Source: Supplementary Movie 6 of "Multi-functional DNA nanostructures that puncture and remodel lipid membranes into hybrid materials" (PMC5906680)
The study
The authors use fluorescence microscopy to test how synthetic DNA nanopores bind to and interact with artificial lipid bilayers. There are no cells. The membrane is DOPC, held above glass on a polymer (PEG) cushion. The nanopore, NP-3C, is a bundle of six DNA duplexes, 9 nm high and 5 nm wide, with three cholesterol anchors.

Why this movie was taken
To follow membrane and nanopores together at a nanopore concentration 1000 times higher than in the single-molecule experiments. The membrane contains the lipid marker Oregon Green 488 DHPE (green); NP-3C carries Alexa Fluor 647 (magenta). Overlap looks white. The membrane was incubated with 5 nM NP-3C for 10 min, unbound nanopores were washed out, and both channels were imaged by confocal laser scanning at about 1 frame per second. Single merged panel; printed clock 0 to 159 s, its zero presumably the start of imaging. Scale bar 2 µm. White circles are the authors' marks.

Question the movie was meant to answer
With NP-3C bound, does the distribution of lipid and nanopore signal change over time, and if so, where and how?

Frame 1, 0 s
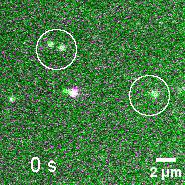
The system is a single fluid bilayer of DOPC, two molecules thick, resting on a hydrated PEG cushion that keeps it and anything spanning it off the glass. At room temperature DOPC is liquid, so the lipids should diffuse freely and even out local differences. NP-3C, a bundle of six DNA duplexes, is highly charged and would not enter this oily layer alone; its three cholesterols anchor it, whether it lies on the surface or spans the membrane, which this image cannot tell. Because unbound nanopores were washed out, later changes should mainly reflect bound nanopores and lipid rearranging together. The test is whether a dense nanopore load leaves the bilayer flat and uniform or remodels it.

At clock 0 s the bilayer is largely continuous, with Oregon Green DHPE across the whole field and Alexa 647 grainy throughout, consistent with dispersed NP-3C but hard to separate from noise. Yet a few submicrometre spots already concentrate lipid marker, mostly with nanopore: two in one circle, one in the other, and a stronger pair between them whose lipid and nanopore signals are partly offset. Extra lipid signal suggests locally stacked or curved membrane, such as a bud or attached vesicle, rather than nanopore clustering alone. These spots could also predate NP-3C.

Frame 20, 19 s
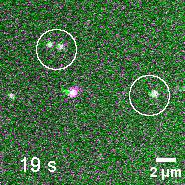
The lipid-rich spots are holding together in a bilayer that should erase them. In polymer-cushioned bilayers lipids diffuse at about 2 to 3 µm²/s (PMC5449062), so in 19 s a lipid typically wanders more than 10 µm and a simple excess of lipid marker in a flat membrane would have spread out. A free submicrometre vesicle would probably have drifted off within seconds. The circled spots instead stay nearly in place, still carrying both Oregon Green and Alexa 647. This favours attached extra membrane, such as a bud, stacked patch or tethered vesicle, though lipids may still exchange with the bilayer. The strong central pair also keeps a lipid-rich, nanopore-poor flank beside its nanopore-rich part, so the two sides have not mixed.

The leftmost spot shifts about 0.3 µm late in the interval while its neighbours stay put, suggesting a loose attachment. The single circled spot gains perhaps 10% in lipid signal, barely beyond its flicker and with no change in width. The surrounding lipid signal dims by about 10% everywhere, more likely bleaching than lipid drawn into spots. No clear remodelling has occurred yet.

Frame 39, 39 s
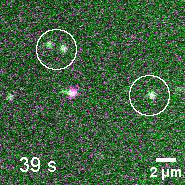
The lipid-rich spots behave as separate bodies, loosely attached to the bilayer, rather than as parts of one growing domain. Between about 23 and 26 s the right-hand spot of the circled pair moves some 0.4 µm from its partner, widening the gap from about 1.1 to 1.5 µm, then stays there. The single circled spot and the leftmost one shift by only 0.1 to 0.2 µm, and the central pair barely moves, so drift of the whole sample does not explain this. Such restricted motion, far slower than typical lipid diffusion, fits tethered vesicles or buds on a membrane neck, and a flat lipid cluster less well.

The single circled body has gained about a quarter in lipid signal and perhaps a tenth in nanopore signal since the start, while the leftmost body has gained no lipid. Its width is unchanged and the lipid display was near saturation at first, so this is only a hint of growth. The two smaller spots, leftmost and left of the circled pair, look richer in Oregon Green at 39 s, but averaged over neighbouring frames they keep their nanopore signal, so NP-3C has not left them. The central pair keeps its nanopore-poor flank. No new spot forms and the bilayer stays continuous, so any remodelling is confined to existing sites.

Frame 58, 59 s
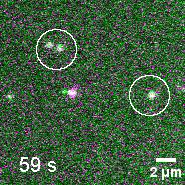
The lipid-rich bodies are still jostling within short tethers rather than merging or splitting, and one may be starting to enlarge. The right-hand member of the circled pair, which moved away earlier, drifts back about 0.4 µm between roughly 41 and 46 s, narrowing the gap from about 1.5 to 1.1 µm. It then stays close to its partner, and the two remain distinct. An out-and-back path like this suggests thermal motion around an attachment, such as a membrane neck or cholesterol-anchored DNA bridging vesicle and bilayer. It gives little sign of directed attraction.

This same body now carries about 20% more lipid signal and 30% more nanopore signal than at the start, although the bilayer around it fades. Its left partner and the leftmost body gain little or no lipid, and the single circled body holds level through this interval. Any growth is therefore slow and differs from body to body. The left member again shows Alexa 647 alongside Oregon Green. The central pair keeps its nanopore-poor flank, so its two parts still do not visibly mix. A faint patch at the edge of the field, beyond the single circled spot, persists with nanopore signal and is probably another, dimmer body. Elsewhere the bilayer stays continuous.

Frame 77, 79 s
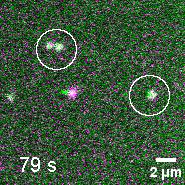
Two of the attached bodies are now enlarging, while all still hold their places without fusing or dividing. Over this interval the right member of the circled pair gains about 20% in both lipid and nanopore signal. The single circled body, level until about 65 s, then gains about 20% in lipid and a little less in nanopore, and broadens slightly, from about 0.71 to 0.76 µm. The left member of the pair and the leftmost body show no clear enlargement, so a general focus or brightness change does not explain this. Membrane and bound nanopores are probably accumulating together at particular sites. Display saturation makes the lipid gain, if anything, too small.

The circled pair stays about 1.05 to 1.2 µm apart. Its partners stay close without joining, so proximity alone is not enough for fusion. Hydration and the charged DNA on their surfaces may oppose it, but that is a guess.

The bilayer's lipid signal keeps fading gently, most likely by bleaching. The central pair's nanopore-rich part shows less lipid overlap in the last two or three seconds, no more than its flicker, and its nanopore-poor flank remains distinct. The dim body at the field's edge is faint in single frames but still present over several.

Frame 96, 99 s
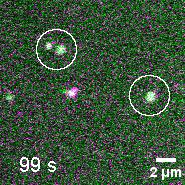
The single circled body is growing fast: over this interval it gains roughly 40% in lipid signal and a third in nanopore signal, and its width rises from about 0.75 to 0.88 µm. The right member of the circled pair gains about 30% in both. Because the two markers rise together, the likeliest reading is membrane already carrying NP-3C accumulating in these bodies, rather than nanopores clustering on a fixed amount of membrane. The leftmost body and the left member of the pair stay the same size, so the growth is selective and is not a loss of focus.

The circled pair's gap varies between about 1.05 and 1.25 µm, reversing direction more than once, and reaches about 1.3 µm at 99 s. This is what thermal motion on separate, short tethers would give, and it shows no steady attraction or repulsion between the two.

The central pair's nanopore-rich part again carries strong Oregon Green by about 82 s and still does at 99 s, so the weaker overlap at 79 s was a passing fluctuation. Its nanopore-poor flank is fainter at 99 s but clear at 96 s, so its loss cannot be inferred. The surrounding bilayer stays continuous and shows no new lipid-rich site, so remodelling is now evident but confined to existing bodies.

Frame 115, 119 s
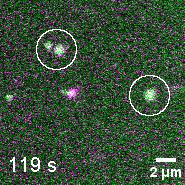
The two enlarging bodies continue to grow, more slowly for the single one, with no fusion or fission. The single circled body gains about a further 15 to 25% in lipid and nanopore signal and reaches nearly 1 µm across, and the right member of the circled pair gains about 25% and is now plainly bigger than its partner. Since the start each has gained about 2.5-fold in lipid and 2.3 to 2.5-fold in nanopore. The leftmost body and the left member of the pair remain close to the resolution limit. The pair sits about 1.25 to 1.4 µm apart, and the smaller partner does not shrink, so the larger one is not growing by absorbing it.

The central pair does not join in. Its nanopore-poor flank stays clear from 102 to 116 s and is weaker at 119 s, within its flicker. In one continuous fluid membrane, freely mobile nanopores should cross this submicrometre distance within seconds, yet the two signals have stayed offset for two minutes. The pair is therefore probably two adjoining bodies without a shared membrane, or NP-3C held in an aggregate, perhaps through its cholesterols, beside a vesicle or bud.

The dim body beyond the single circled one persists in about the same place. The surrounding bilayer shows no lasting gap or new lipid-rich site.

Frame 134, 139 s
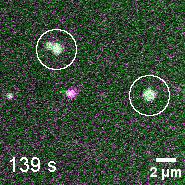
The circled pair has come into its closest contact so far, partly because the right member moves and partly because it is now so large. The two stay about 1.2 to 1.3 µm apart until about 131 s. The right-hand member then moves toward its partner, and by 136 to 139 s their centres are about 1.0 µm apart with overlapping signals. The left member hardly moves, so this is one body swinging on its tether rather than mutual attraction. Two lobes remain, and at this resolution touching membranes look much like a shared neck. Fusion should round the pair into one body, whereas simple contact should let them part again.

Growth continues meanwhile. The right member and the single circled body each gain about 30% in lipid and nanopore signal over the interval, the single one reaching about 1.1 µm across. The left lobe keeps its size and both markers, so contact has not visibly drained it into its neighbour.

In the central pair, the nanopore-poor flank comes and goes but is clear at 133 to 136 s, so the two parts still do not mix. The surrounding bilayer stays continuous and keeps fading gently, without new lipid-rich sites.

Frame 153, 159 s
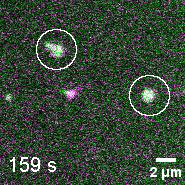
The circled pair stays in contact without rounding into one body: its two lobes persist for 20 s after meeting, about 1.0 µm apart until about 153 s and then 1.1 to 1.2 µm. Optical blur of two such bodies is enough to fill the space between them, so the signal there is no evidence of a bridge, though a thin neck cannot be excluded. Fused fluid membranes would be expected to relax into one rounded body, so touching on separate tethers remains likelier.

The single circled body ends about 1.2 µm across and the right member of the pair about 1.1 µm, both still gaining lipid and nanopore. The central pair keeps its nanopore-poor flank, and the leftmost body keeps its size.

Over the whole movie, then, extra lipid and nanopore accumulate together in two attached bodies on a continuous bilayer. Each gains roughly fourfold in both markers, while the leftmost body and the left partner stay close to the resolution limit and the surroundings fade. Unbound NP-3C had been washed out, so the material probably comes from the surrounding membrane with its bound nanopores, but no flow is seen. Whether NP-3C drives this would need the same membrane without nanopores.

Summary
NP-3C anchors in a fluid DOPC bilayer through its cholesterols, and the test is whether dense loading reorganises the membrane. At 0 s the bilayer is continuous, but a few attached bodies already concentrate lipid marker, mostly with nanopore. They persist although fluid lipids should disperse, suggesting buds, stacked membrane or tethered vesicles.

Two of them then grow. The single circled body gains about 4.5-fold in lipid and 3.7-fold in nanopore signal, widening from about 0.7 to 1.2 µm. After a level phase it rises from about 65 s, fastest between 80 and 100 s. The right member of the circled pair gains about fourfold in both, widening from about 0.6 to 1.1 µm, slowly at first and then faster. The left member and the leftmost body keep their size, and the central pair does not grow.

The pair's gap widens from about 1.1 to 1.5 µm at 23 to 26 s, returns to 1.1 µm by 46 s, and closes to about 1.0 µm at 136 to 153 s, when the enlarged right lobe overlaps its partner. Two lobes remain to the end. The surrounding lipid signal falls by about 40%, probably mainly through bleaching: the gain of the two bodies is only a few percent of what the field loses.

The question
Yes: lipid and nanopore signal become more concentrated together at both circled sites over about 160 s. A uniform focus or brightness change explains this poorly, because nearby small bodies keep their width and the bilayer fades. No new lipid-rich site appears. The lipid display saturates in these bodies, so the lipid gain is a minimum.

The movie answers the question partly. The joint rise and roughly constant ratio of the markers suggest accumulation of membrane already carrying NP-3C, and the authors describe such bodies as membrane protrusions. The view from above cannot show their shape, where the lipid came from, or that NP-3C caused the change, without a nanopore-free control. In other work, cholesterol-anchored DNA origami made vesicles form tubules, depending on curvature, affinity and surface density (PMC5824810); NP-3C is straight, so crowding or added area may matter more here, which is a guess.

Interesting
1. Growth is selective. The two growing bodies may draw lipid and NP-3C from the bilayer through open necks, while the others are sealed off. I am confident of the difference, but the mechanism is a guess. In the paper's bleaching movie a lipid nanotube regains signal progressively from one end, so lipid moves along protrusions there, and most round bodies beside it hold steady for over four minutes. Bleaching single growing bodies and measuring recovery in each channel would test the idea.

2. The central pair keeps a lipid-rich, nanopore-poor flank about 0.9 µm from its nanopore-rich part throughout. Channel misalignment is unlikely, since the other bodies coincide within about 0.1 µm. It could be a nanopore aggregate beside a vesicle; cholesterol-modified DNA nanostructures are known to aggregate (PMC8707602). I am confident of the offset. Its lipid signal falls only slightly, which bleaching could explain. Super-resolution imaging and z-stacks with swapped dyes would help.

3. The circled pair moves together and apart, ending as a bilobed body. Blur alone can account for the signal between the lobes, and the small lobe does not shrink as the large one grows, which favours contact over fusion, although DNA bridging or a thin neck remains possible. Bleaching one lobe to look for exchange could distinguish these.

